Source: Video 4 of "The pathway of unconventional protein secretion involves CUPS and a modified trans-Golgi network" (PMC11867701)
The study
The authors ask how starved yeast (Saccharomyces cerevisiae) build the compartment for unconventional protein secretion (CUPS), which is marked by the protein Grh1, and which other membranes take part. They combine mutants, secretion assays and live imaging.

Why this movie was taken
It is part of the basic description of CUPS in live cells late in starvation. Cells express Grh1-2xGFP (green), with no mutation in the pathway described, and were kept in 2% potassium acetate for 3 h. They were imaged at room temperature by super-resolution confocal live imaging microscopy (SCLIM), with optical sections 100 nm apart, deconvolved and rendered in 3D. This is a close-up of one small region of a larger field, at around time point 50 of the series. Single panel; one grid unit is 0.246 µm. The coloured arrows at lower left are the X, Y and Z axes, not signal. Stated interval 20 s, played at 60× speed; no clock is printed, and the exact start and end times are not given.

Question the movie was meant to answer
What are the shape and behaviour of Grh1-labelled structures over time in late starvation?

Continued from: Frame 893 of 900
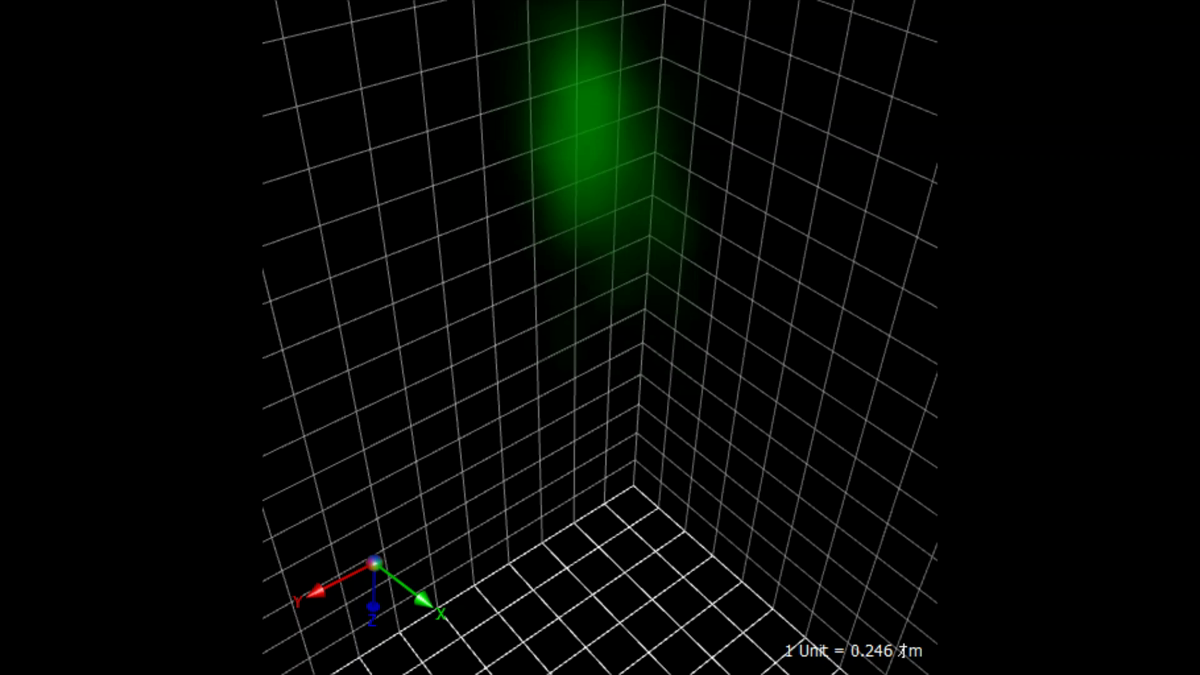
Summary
In budding yeast, Grh1 is a peripheral membrane protein normally found near ER exit sites and on early Golgi. In other work, starvation gathers it into CUPS, which are needed to export proteins that never enter the ER. Here, 3 h into starvation, Grh1 already marks one main compartment, roughly 0.3-0.4 µm across and 0.6-1.1 µm along the optical axis, and it persists for roughly 30 min (times counted from movie start).

Within the first minute the CUPS is already changing, and it goes on shifting between dense rods, paired arms, loop-like outlines and dim, broad bodies. At about 14 min a long ridge opens into a rod with a broad flank, then closes again, each within 20 s. Similar cycles continue to the end. Flexible tubules or curved cisternae repeatedly separating and folding probably explain them, with rotation contributing. From about 8 to 19 min this happens while the CUPS keeps its sideways position within about 0.2 µm. It then jumps about 1.5 µm in one step while a neighbouring Grh1 structure in the wider view (Video 2) stays put, returns near its old place by about 24 min, and jumps again, this time together with the neighbour. Single dimmings reverse within a minute. Peak signal nevertheless rises by about a third over the first 8 min and is about a third lower in the last 7 min than in the middle, so a slower net loss, bleaching or depth change late on is not excluded.

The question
The movie answers partly. Late in starvation, Grh1 marks a single main compartment with uneven density. It forms rods and flanks (frames 1, 427), ridges (417), spindles with tails (517), patchy bodies (723) and ovoids (893). It keeps changing within 20 s, opening and regathering reversibly rather than maturing in one direction (417-437, 763, 833). Staying in place and reshaping are therefore compatible: the CUPS holds one position for 11 min without holding one form. Loop-like outlines around Grh1-poor middles (between 361 and 417, and before 833) are compatible with the cavity and curved saccules seen by electron microscopy (PMC4868542), but do not prove them.

The long direction stays within about 25 degrees of the optical axis at every time point, so the elongation of the rods, ridges and tails is probably largely axial blur. Electron microscopy gives CUPS of about 200 nm (PMC4868542), so the true body may be smaller and rounder than it looks. Rotation, focus, missing cell outlines and 20 s sampling also prevent firm conclusions about membrane continuity, fusion or directed transport. One region cannot show how typical this CUPS is.

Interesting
1. Grh1 signal falls and recovers within 20-60 s (frames 685-715, 723-763, 833-893). The step-to-step changes do not follow those of the neighbouring structure over the first 20 min, so flicker of the whole field is unlikely; Grh1 may exchange with a cytosolic pool, or this CUPS alone may leave focus. Many of the late dips coincide with movement. I am confident of the fluctuation but not its cause. Photobleaching recovery, with a stable second marker on the same membrane and a fixed-cell control, would separate these.

2. The CUPS returns to two-armed and loop-like forms, suggesting a flexible scaffold that unfolds and refolds. My confidence is moderate, since rotation could mimic this. Faster imaging with a cell-outline marker, and correlative electron microscopy of open and compact forms, would test it. Depleting ATP or disrupting actin would show whether the reshaping, and the jump made without the neighbour, are active.

3. A faint spot or strand recurs near the lower end, sometimes apart and sometimes joined to the CUPS (frames 361, 507, 517, 763). It could be a carrier, a tubule with a Grh1-poor neck, or axial blur and background, since it lies mainly deeper along the optical axis. My confidence is low. Faster two-colour imaging with a COPII, COPI or endosomal marker could identify and track it.

